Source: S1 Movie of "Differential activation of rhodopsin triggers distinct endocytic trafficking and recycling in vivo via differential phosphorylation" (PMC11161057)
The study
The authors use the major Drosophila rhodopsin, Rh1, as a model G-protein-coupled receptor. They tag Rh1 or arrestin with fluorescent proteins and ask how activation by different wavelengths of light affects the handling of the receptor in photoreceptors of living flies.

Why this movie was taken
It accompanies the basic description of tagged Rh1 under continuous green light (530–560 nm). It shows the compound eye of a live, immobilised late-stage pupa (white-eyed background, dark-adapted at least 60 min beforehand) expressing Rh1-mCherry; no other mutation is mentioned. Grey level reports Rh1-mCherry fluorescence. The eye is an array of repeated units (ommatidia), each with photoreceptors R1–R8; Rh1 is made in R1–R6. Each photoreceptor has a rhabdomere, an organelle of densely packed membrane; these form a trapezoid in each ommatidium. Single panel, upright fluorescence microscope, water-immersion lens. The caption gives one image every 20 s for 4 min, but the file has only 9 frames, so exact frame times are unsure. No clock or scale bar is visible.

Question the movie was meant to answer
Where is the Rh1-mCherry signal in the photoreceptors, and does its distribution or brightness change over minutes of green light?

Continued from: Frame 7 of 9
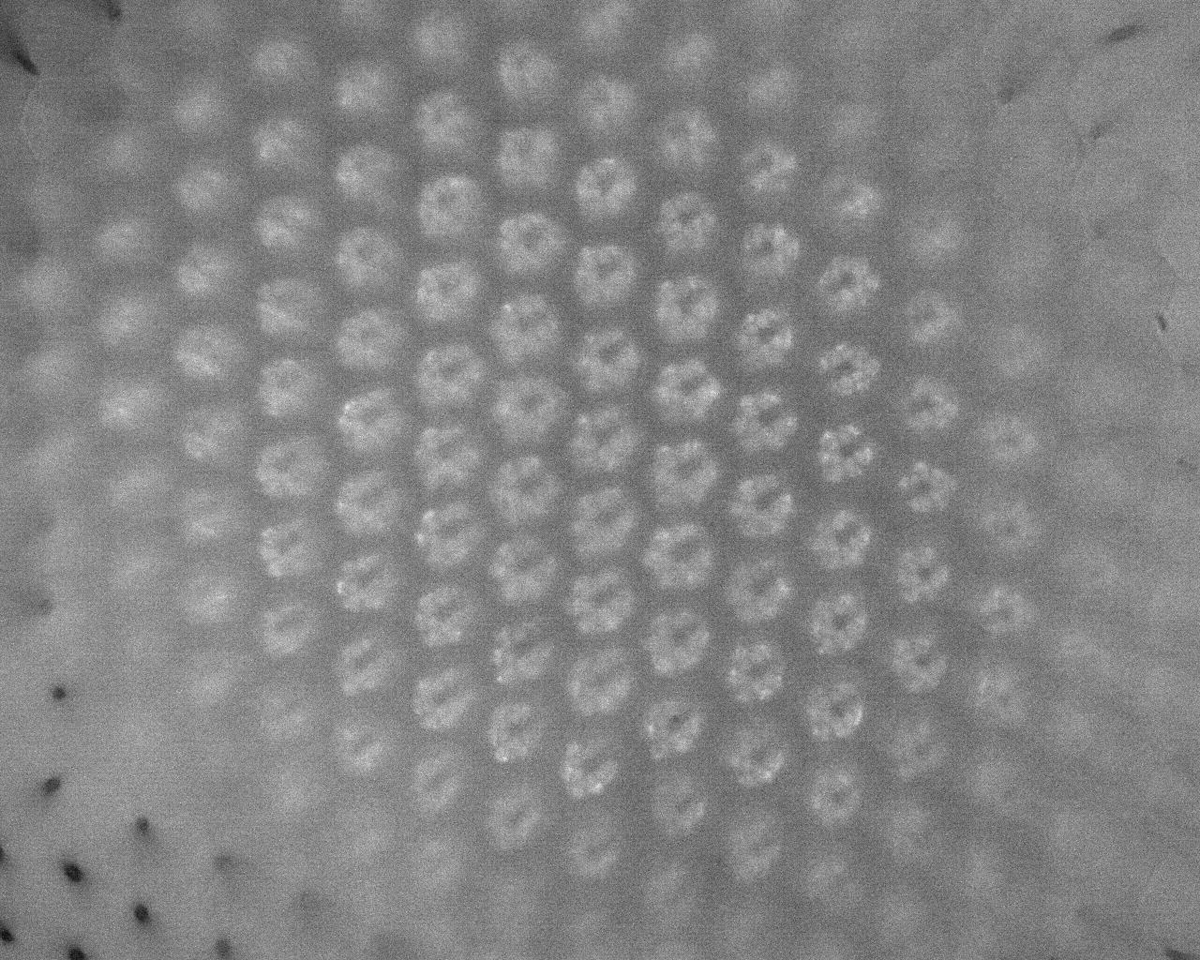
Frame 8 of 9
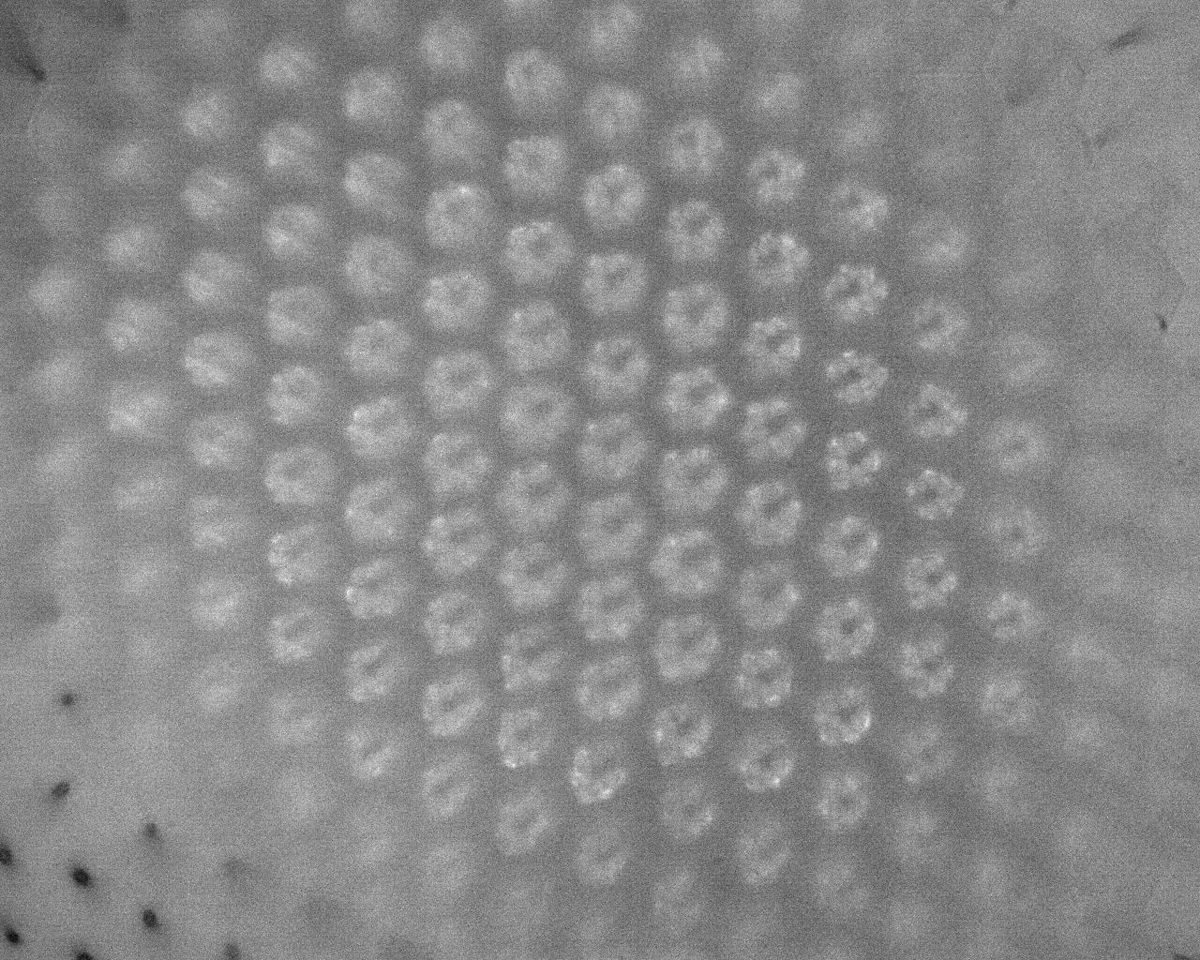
R1–R6 keep the broad, mottled Rh1-mCherry ring around a dark core, but the rhabdomere positions stand out less again, falling from a little under half to about a third of their starting contrast. No crisp rhabdomere dots return. The small bright spots outside the rhabdomeres persist at nearly the same contrast, carried along as the whole eye drifts, and the dark core has not widened.

A loss from the rhabdomeres without a matching loss from the spots would fit slow further uptake or continued bleaching of rhabdomeric mCherry. However, this interval also has the largest shift of the eye, about a seventh of an ommatidial spacing. A tilt or focus change could reduce the dots selectively if they lie at a different depth from the spots, so this is weak evidence of a cellular response.

Receptor activation probably continues, with photoconversion back to rhodopsin limiting net uptake, or with endocytosis matched by onward trafficking or degradation. The pattern cannot separate these from bleaching. The persistent spots remain plausible Rh1-containing endosomes, but without a marker or visible movement their identity is a guess.

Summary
Photoreceptors R1–R6 hold Rh1 in rhabdomeres, where packed microvilli capture light. From other work, light-activated rhodopsin can bind arrestin and be endocytosed [PMC2633617]; green light can activate Rh1 and also return metarhodopsin to rhodopsin. Frame times are uncertain: frames are about 20–30 s apart, depending on whether the nine frames cover the whole 4 min.

At the start, Rh1-mCherry formed distinct rhabdomere dots around a dark core. By frame 3 (about 40–60 s), dot contrast relative to local signal had fallen by about a third, signal filled more of each cluster, and small bright spots outside the rhabdomere dots had appeared in most central ommatidia. By frame 5 (about 80–120 s), dot contrast was about half its starting value and nearly all central ommatidia showed mottled rings with such spots. The pattern then changed little until frame 7. At frame 8 (about 140–210 s) the dots weakened again to about a third, as the eye shifted, and they did not recover by the last frame. Early, light-driven uptake into cell bodies is the likeliest explanation. Bleaching of rhabdomeric mCherry probably contributed, and mild tilt or fading autofluorescence may have.

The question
The movie answers partly. Frame 1 clearly shows Rh1-mCherry mainly in the rhabdomeres of R1–R6, with a weaker surrounding haze. Under green light its distribution changes: rhabdomeres lose contrast against the cell bodies while discrete spots gain contrast outside them. Focus drift alone is unlikely, because the curved eye samples many depths and the crispest dots anywhere in the field faded early, while marginal bristles stayed about as sharp. This fits receptor moving inward, but no receptor is seen leaving a rhabdomere, and preferential bleaching that unmasks an existing cell-body pool remains possible. Brightness is not answered: the background changes too, grain more than triples and display scaling is unknown, so receptor loss cannot be measured. Without a dark or other-wavelength control, dependence on Rh1 activation is untested.

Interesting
First, bright spots outside the rhabdomeres emerge from frame 2, multiply until about frame 5, and mostly stay in place within their ommatidia. They could be endosomes holding Rh1. In fixed dark-adapted wild-type retinas such vesicles are rare, about 4–6 per 100 ommatidia, whereas after a day of light most Rh1 vesicles carry Rab7 [PMC2633617]; here there are about two spots per ommatidium. Confidence is high that they are real structures, low to moderate for their identity. Rab5 and Rab7 markers, with confocal imaging and blocked endocytosis (shibire-ts), would test this.

Second, most of the change comes early, then slows. Photoconversion may limit active metarhodopsin, or bleaching may have slowed. Confidence in the slowing is moderate to high, in its cause low. Varying wavelength and intensity, adding dark recovery, and comparing arrestin mutants or a non-activating Rh1 would help separate these.

Third, ommatidia on one flank that are barely visible in frame 1 appear as filled discs by frame 3 and remain, their displayed contrast about doubling by frame 5. The opposite flank shows no such gain, so a general shift of receptor into cell bodies does not explain it well. Tilt, or autofluorescence fading over that side, is more likely. Focus-stacked imaging with a second, non-internalised rhabdomere marker would test it.

